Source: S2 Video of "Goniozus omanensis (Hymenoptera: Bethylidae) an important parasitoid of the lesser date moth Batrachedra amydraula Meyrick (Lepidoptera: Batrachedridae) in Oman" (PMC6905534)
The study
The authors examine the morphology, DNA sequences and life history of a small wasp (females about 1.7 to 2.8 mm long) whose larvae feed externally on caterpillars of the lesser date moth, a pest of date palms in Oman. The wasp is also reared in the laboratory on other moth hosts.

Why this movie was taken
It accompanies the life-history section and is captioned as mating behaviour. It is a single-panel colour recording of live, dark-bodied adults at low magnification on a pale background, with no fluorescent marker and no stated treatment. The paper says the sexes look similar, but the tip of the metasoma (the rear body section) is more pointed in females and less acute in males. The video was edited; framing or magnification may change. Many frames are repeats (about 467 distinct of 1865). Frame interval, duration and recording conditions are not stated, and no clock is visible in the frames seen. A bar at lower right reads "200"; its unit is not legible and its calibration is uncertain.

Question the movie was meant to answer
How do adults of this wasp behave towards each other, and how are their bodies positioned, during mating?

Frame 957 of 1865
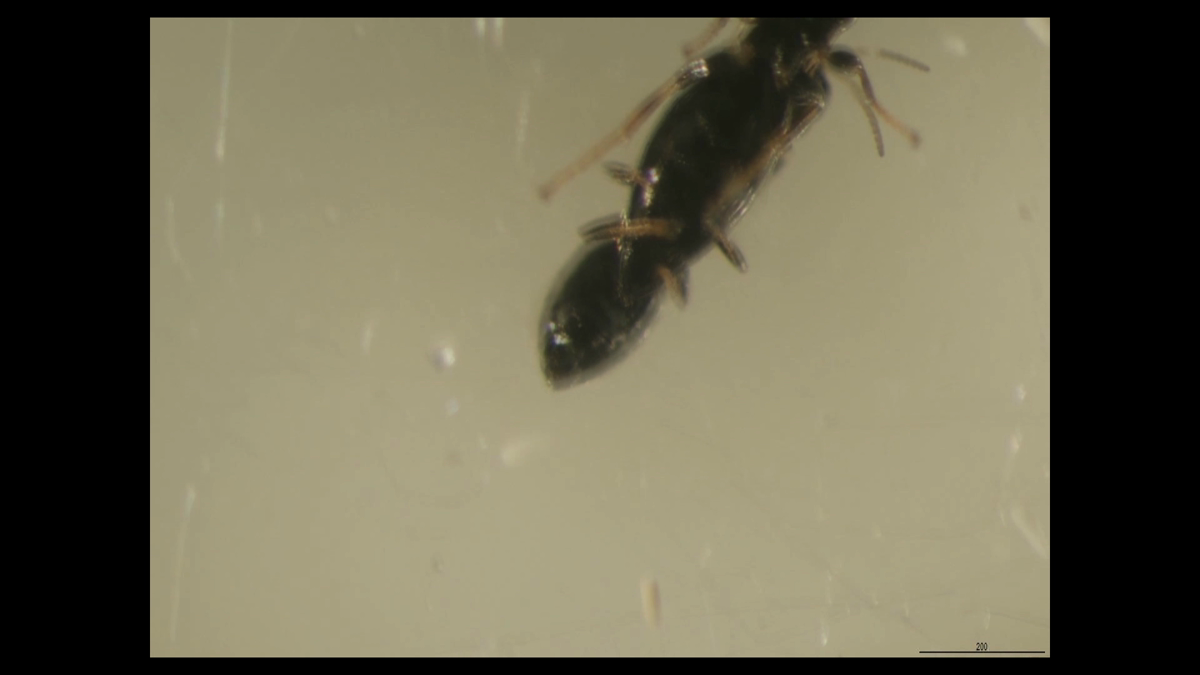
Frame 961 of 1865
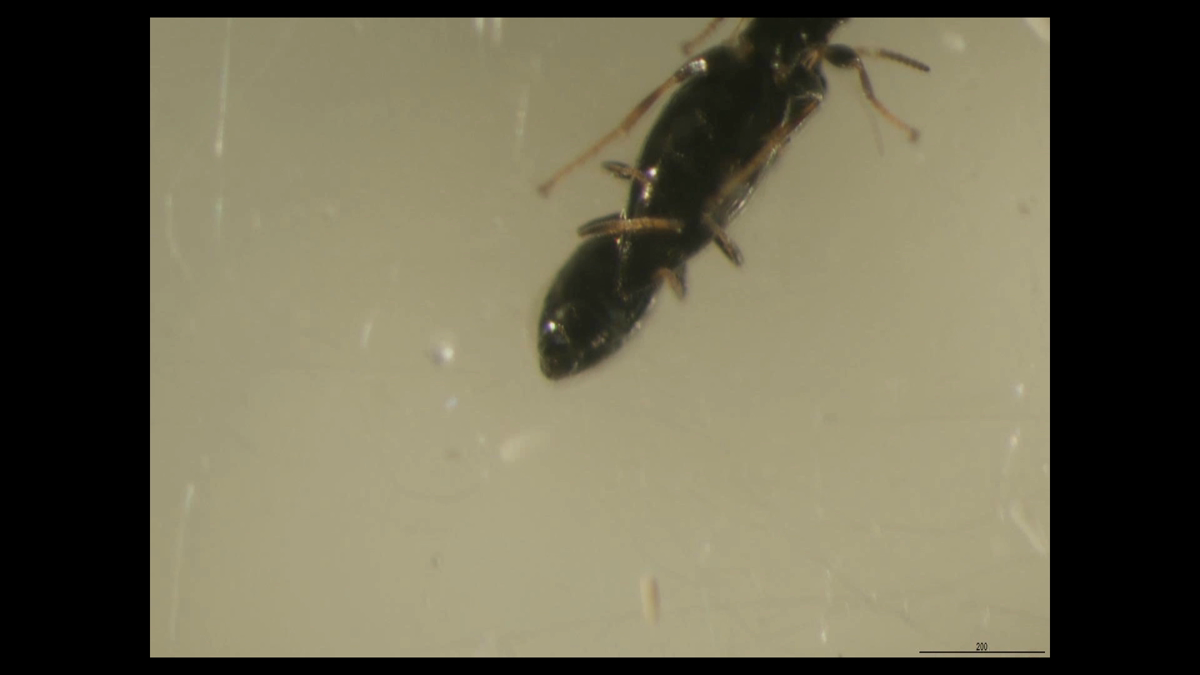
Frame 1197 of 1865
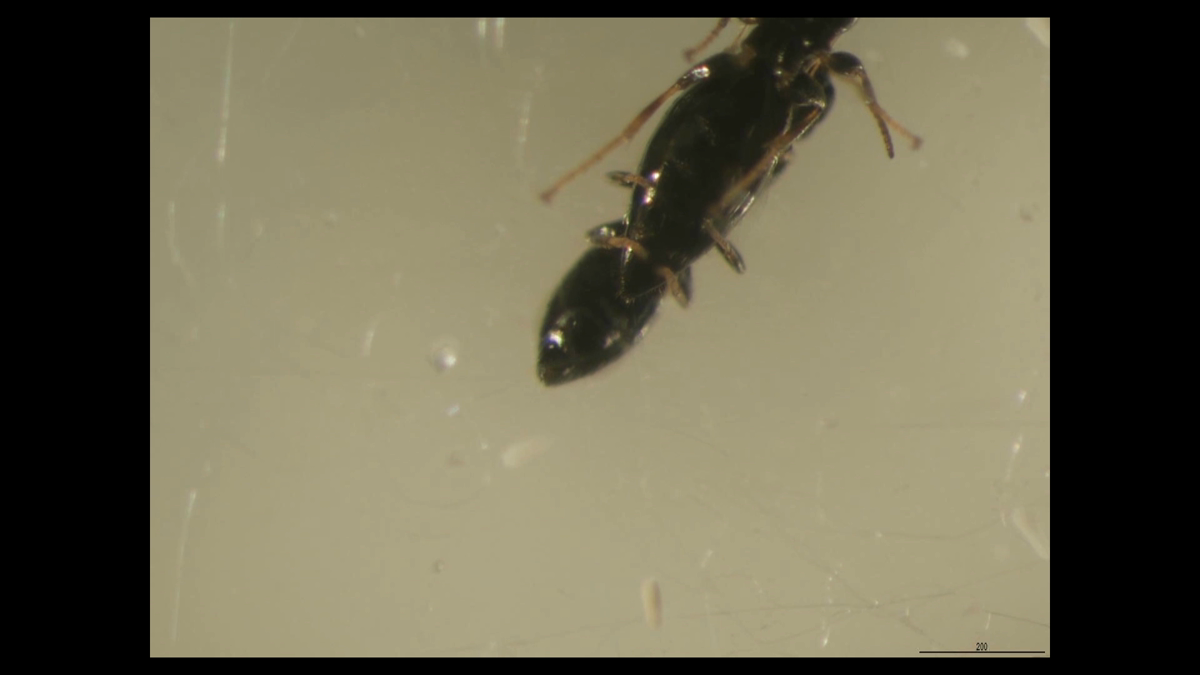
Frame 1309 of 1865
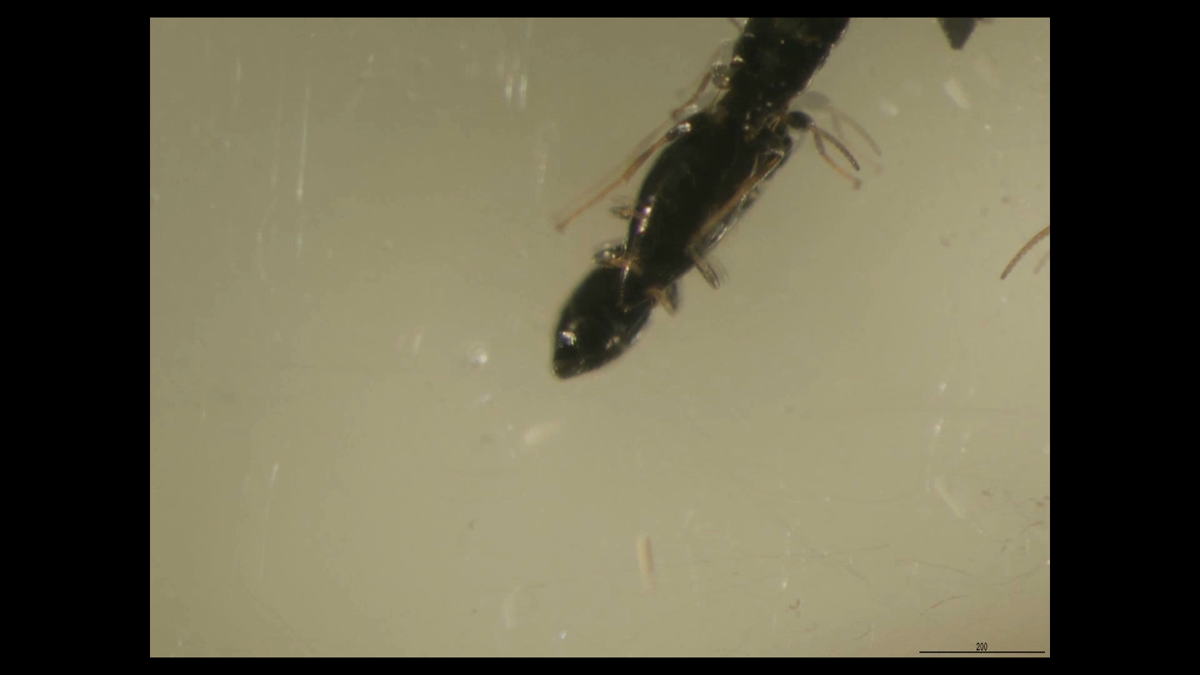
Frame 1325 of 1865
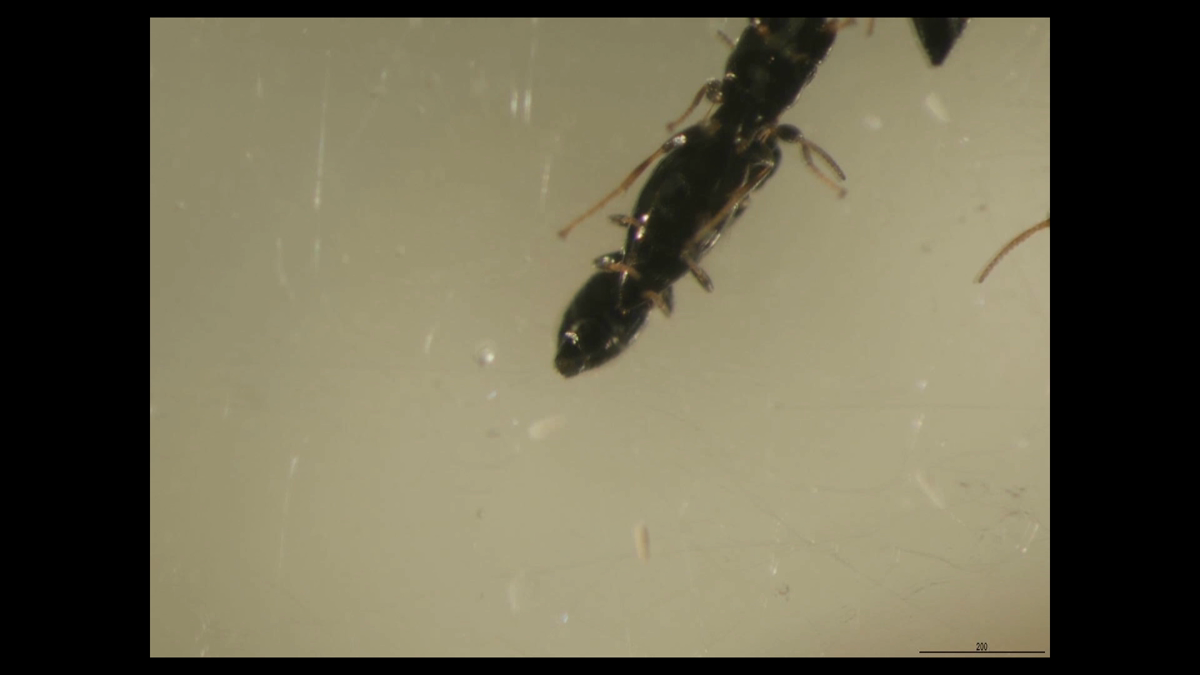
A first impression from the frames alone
Repeated genital opening after the last curl, with no new coupling attempt. After the second curl is released, the clasper exposes a brownish genital end several times (clear near 1172, 1329, 1489 and 1758, and apparently more weakly near 1225) while its legs keep hold and no curl follows. The first release, by contrast, was followed by withdrawal and a new curl by 253. This difference suggests a change of behavioural state after the long curl, perhaps from attempting to post-copulatory holding. The function could be resetting the capsule, clearing fluid, a display to the partner, or failed initiation of another curl. The background describes no such behaviour. The exposures are seen; the function is a guess.

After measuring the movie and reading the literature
Male wasp repeatedly bares genitalia after mating curl
After straightening from his second mating curl, one tiny male wasp kept hold of his partner and opened his genital tip at least five more times, with no new curl before the clip ended.

What cannot be tested comes first: this is one pair, without a clock, and the clip stops while the male still holds. Sperm transfer, the partner's response and what came next are not seen.

A wasp with a blunt abdomen clasps one with a pointed abdomen; by the paper's sex description the clasper is the male. He begins curled under the partner, releases at about 117-121, curls again by about 253, adjusts for a long time, looks tightly seated from about 545, and releases at 857-861.

The observation holds. At release a brown two-lobed structure projects, then closes by about 905. It then reopens five more times, near 1165, 1233, 1341, 1469 and 1773. Each time the tip outline becomes notched and flared, above every local closed frame, and the same test finds the openings at both releases. The second is weak by tip width. A sixth candidate near 1609 widens without flaring, so I do not count it. One single-frame spike at 977 is a measurement error as judged from the crops. None of the five is followed by a curl: the tip never moves towards the curled position, a shift the same measurement finds in both real curls. Two openings lie in a stretch of constant zoom. The lobes agree with the paired gonostyli in the paper's figures; that identity is an inference.

The interpretation is weaker. The contrast with the first release does not stand: that free interval lasted about 125 frames, while the first re-opening after the second release took about 284. The capsule is also exposed while the male positions himself for the second curl (393-529), so opening is not special to a later state. One difference remains: before the second curl the hind tarsi reached over the tip and shifted grip (209-249), and sampled frames around all later episodes show unchanged grip.

The simplest account is resetting or clearing of the capsule during holding after release. A sub-threshold new attempt, or telescoping of the end segments alongside the flaring, is not excluded. A display has no support.

The paper describes none of this. The nearest work I opened is on a water scorpion, where males withdraw the capsule, hold on, and copulate again. What is left as new is repeated free opening without bending, in a single bethylid pair; older Goniozus accounts could not be read. It is a modest natural-history detail.

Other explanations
1. Sub-threshold or pending initiation of another copulation (about 25%). For: the capsule is open before the second seat (393-529), and the clip ends early. Against: 0 of 5 openings led to a curl in view; before the actual second curl the hind tarsi reached over the tip and shifted (209-249), with no such leg change seen in samples around 6 of 6 episodes.
2. Passive telescoping or ventilatory pumping of end segments exposing the capsule (about 15%). For: the end plate slides and highlights change; E widens without flaring. Against as the whole story: A-D and F flare sideways with a notched outline, so more than sliding is involved; telescoping may still accompany it.
3. Display to the partner (about 3%). For: nothing specific. Against: no visible partner response; partner behaviour was not measured.
4. Imaging artefact (about 2%). Against: A and B at fixed zoom; shape returns to baseline between events. For: the single spike at 977 shows the metric can misfire on one frame, but the five openings span several consecutive frames.
5. Extruded female tip (under 1%). Against: the clasper's tip is blunt and bilobed, the partner's pointed.

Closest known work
Nearest, opened: PMC11664208, water scorpion Nepa hoffmanni. Same: male extends a genital capsule, withdraws it after copulation, stays mounted without coupling, and copulates repeatedly; refused males retract the capsule and stay on. Differs: another order; repeated free openings without an abdominal bend are not described in the passages read. Left as new: only that detail, in one pair of a bethylid.
PMC12022670 (opened), longhorn beetle Moechotypa: male stays mounted as guard after withdrawal. Differs: no repeated genital opening in the passages read.
PMC11432625 (not opened, abstract only), crane flies: rhythmic male genital movements, but during copulation.
No bethylid mating description surfaced in open PMC. Older Goniozus biology papers cited by the source were not accessible, so absence from print is not established.

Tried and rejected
A regular rhythm: peaks near 1165, 1233, 1341, 1469 and 1773 (plus doubtful 1609) have unequal gaps, and the time base is uncertain. Six openings: reduced to five because E fails the flare test. Pooled baseline for the width measure: replaced by local baselines because the closed tip drifts with zoom. ORB registration timed out; first periodicity script failed, rerun in 15. The width index is invalid when legs overlap or the body is curled (e.g. 229). The release-2 baseline in the flare test is inflated by the spike at 977. Ghosting as edit cuts: also present at non-release frames (149, 957), so read as blending; an edit cannot be excluded. Leg trigger for openings: none seen.

